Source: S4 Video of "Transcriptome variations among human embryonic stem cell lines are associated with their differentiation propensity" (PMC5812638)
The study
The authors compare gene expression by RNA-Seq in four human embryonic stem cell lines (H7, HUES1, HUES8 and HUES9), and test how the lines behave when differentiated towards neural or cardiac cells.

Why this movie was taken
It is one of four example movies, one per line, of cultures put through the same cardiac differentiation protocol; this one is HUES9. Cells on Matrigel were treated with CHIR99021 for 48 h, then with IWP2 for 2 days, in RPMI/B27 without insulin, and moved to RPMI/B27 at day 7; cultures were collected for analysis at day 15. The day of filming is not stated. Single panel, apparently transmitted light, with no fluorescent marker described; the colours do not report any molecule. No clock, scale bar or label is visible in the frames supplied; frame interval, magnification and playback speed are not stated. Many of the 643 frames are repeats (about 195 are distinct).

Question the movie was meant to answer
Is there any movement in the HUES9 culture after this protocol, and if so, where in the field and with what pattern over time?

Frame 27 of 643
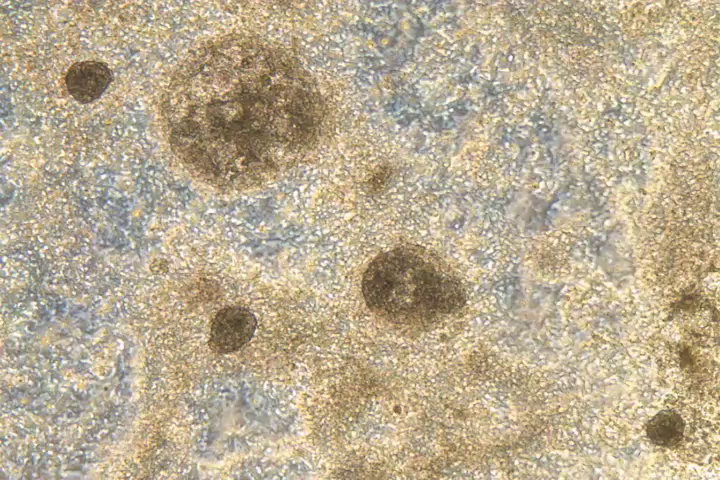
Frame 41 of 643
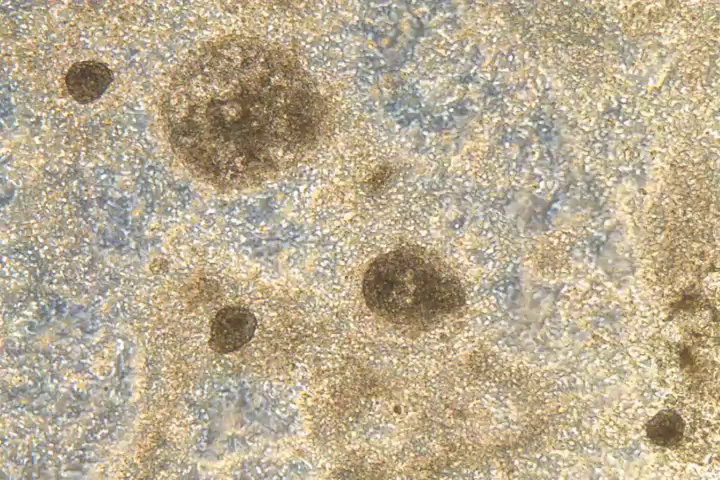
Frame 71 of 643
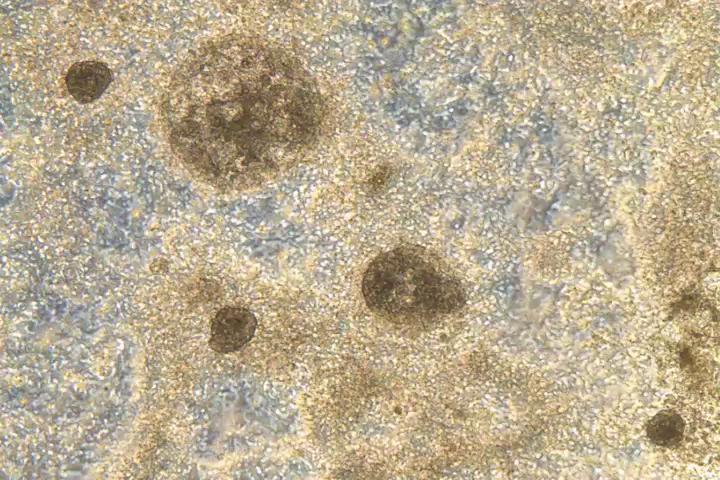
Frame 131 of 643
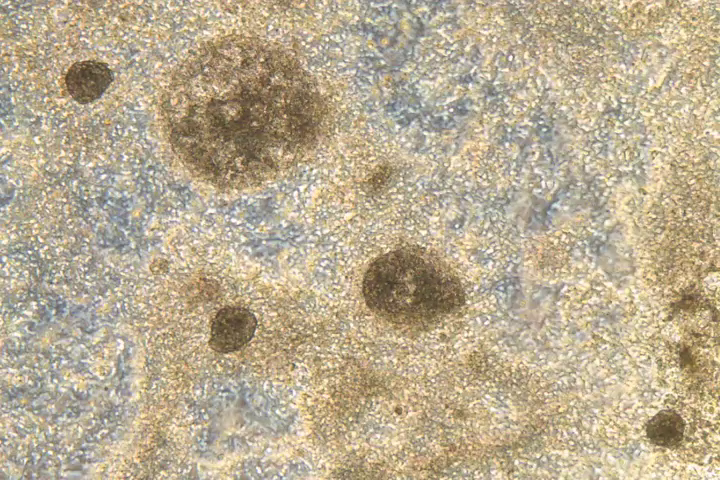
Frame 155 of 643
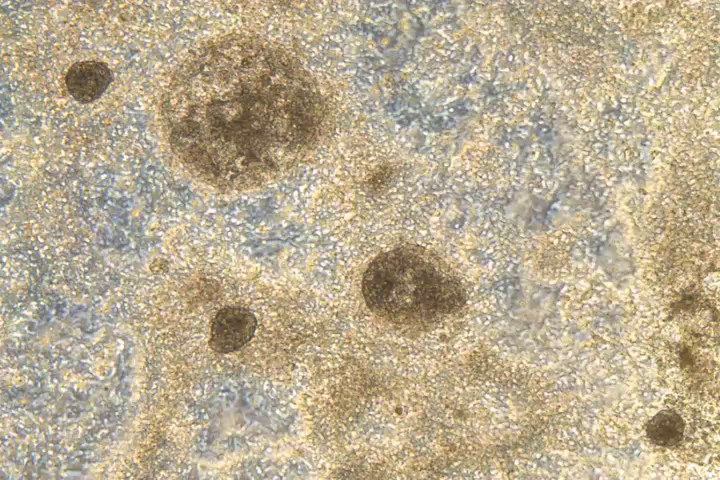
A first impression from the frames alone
The neighbour's next interval depends on when the linked group fires within its cycle, as in phase resetting. The notes treat the neighbour as drifting in and out of step. Sorting its intervals by where the linked beat falls shows a pattern. When the linked beat comes 14-20 frames after the neighbour (neighbour at 23, 371, 495), the neighbour's next interval is long: 68, 68 and 76 frames. When the linked beat comes within about 4 frames of it (187, 245, 309, 439, 571), the next interval is 58, 64, 62, 56 and 56. When the linked beat comes late in its cycle (neighbour at 91, linked at about 129), the next interval is 48. An early input that delays and a late input that advances is the known signature of electrotonic or mechanical modulation of a pacemaker that is not captured (modulated parasystole). It would explain how synchrony is regained after each separation, which two free-running clocks would not do reliably. One interval does not fit easily: 139 to 187 is also 48, with no linked beat inside it before the neighbour fires. Only ten intervals exist, and two-frame sampling with repeated frames adds error.

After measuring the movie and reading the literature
Lone neighbour beats may delay a heart-cell clump
In one movie of human heart cells, a small beating clump waited longest before its next beat on the three of ten occasions when its neighbours had beaten shortly after it; this hints at weak coupling, but three cases cannot prove it.

The HUES9 field holds several dense beating clumps. The large mottled clump, the small clump beside it and the oval beat together ten times, within 7 frames of one another. A small clump to the lower left of the oval (the neighbour) beats sometimes with them and sometimes alone.

I timed beats from image motion. The reader's times hold to about 2 frames. Of ten neighbour intervals, the three in which the linked group beat 16-22 frames after the neighbour are the three longest (67-76 frames). Five with near-coincident beats were 56-63, one late case 47, and one with no linked beat 50. Compression does not make the pattern: beats fall across the 14-frame refresh cycle, 3-frame jitter leaves the fit standing, and neither region moves when the other beats alone.

Whether this is coupling is undecided. The tests that would settle it (long recordings, pacing, block of gap junctions or contraction) cannot be run on this file. Against coupling: the stated contrast, early delay versus coincident beats, is reached by surrogates with p 0.04-0.10; leave-one-out prediction is weak; coincidence within 8 frames is borderline; and the rule was chosen after seeing the data. For it: the overall lag-interval fit (p about 0.003), early intervals against all others (p 0.004-0.014) and coincidence within 5 frames (6 of 11 beats, p 0.009-0.03) are uncommon in surrogates. An unlinked far-right clump shows no consistent effect, though it gave only six beats. Simulations show that coupling of plausible size would be found only a third to two thirds of the time. I put early delay by coupling slightly below even odds.

The late-advance half is unsupported. It rests on one interval of 47 frames, and the only unperturbed interval is 50. The intrinsic cycle is therefore unknown, and an advance cannot be measured. That beat also follows the linked beat by 10 frames, so it may simply have been driven. Three of the separations follow long pauses in the linked group (78-89 frames), and the group shows no matching dependence on the neighbour, though few beats bear on that.

The paper says only that HUES9 contraction occurs mainly in large clumps, and its figure of this experiment gives no timing. Phase resetting is already measured in human heart-cell spheroids, and lost and regained synchrony across fibroblasts is published. The other three movies each show one rhythm, at most with a stable lag, so they cannot test the rule. This is a plausible, underpowered example of known behaviour; the electrical and mechanical routes are untested.

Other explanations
1. Two irregular clocks plus a pattern picked afterwards, about 40%. For: 10 intervals, SD 9 frames, delay contrast p 0.04-0.10, weak cross-validation. Against: full-fit, early-versus-rest and 5-frame coincidence surrogates.
2. Coupling by occasional driven beats or mutual pull, without graded resetting, about 10%. For: 138.1 follows the linked beat by about 10 frames; linked intervals after two long pauses are short (51.5, 55.1). Against: linked beats at 38, 386 and 515 trigger no neighbour beat; reverse dependence R2 0.01 (few informative lags); linked intervals of 54-55 also occur without separation.
3. Shared hidden drive, about 4%. For: no fixed order in near-coincident beats. Against: both sides beat alone.
4. Compression or passive tugging, about 1%. Against: no cross-movement; survives 3-frame jitter.

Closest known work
Nearest: PMC12900431 (opened at passages): phase response curves of human iPSC-heart-cell spheroids; early stimuli have negligible effect or prolong, later ones shorten; used in a modulated-parasystole model. Same: tissue type and early-delay rule. Differs: imposed optogenetic stimuli with voltage imaging. Left as new: only a candidate example between spontaneously formed clumps in one movie.
PMC3123623 (opened at passages): cardiomyocytes joined by fibroblasts lose and regain synchrony, with asynchronous spells under 30 beats. Same: intermittent synchrony. Differs: engineered chip; no interval-versus-phase plot in the passages read.
PMC8178324 (opened at passages): two clusters in contact synchronise to a longer interval. Differs: contact, full synchrony.
PMC8313529 (abstract only): cardiac spheroids said to cooperate mechanically.
PMC517946 (abstract only): two rat cells synchronise through a microchannel.
Modulated parasystole and chick-aggregate resetting are long established (general knowledge; PMC12900431 cites both); my chick search returned nothing relevant.

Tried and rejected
Compression refresh as source: rejected. Passive motion: rejected. Reverse phase dependence: not found, but few informative lags. Serial alternation in neighbour intervals: r -0.10. Interval-rotation null: R2 p 0.001-0.03, leave-one-out p 0.08-0.34. Four alternative early windows select the same 3 beats, so they are not independent confirmation. Other movies as replicates: one rhythm or a stable lag in each pair of regions.

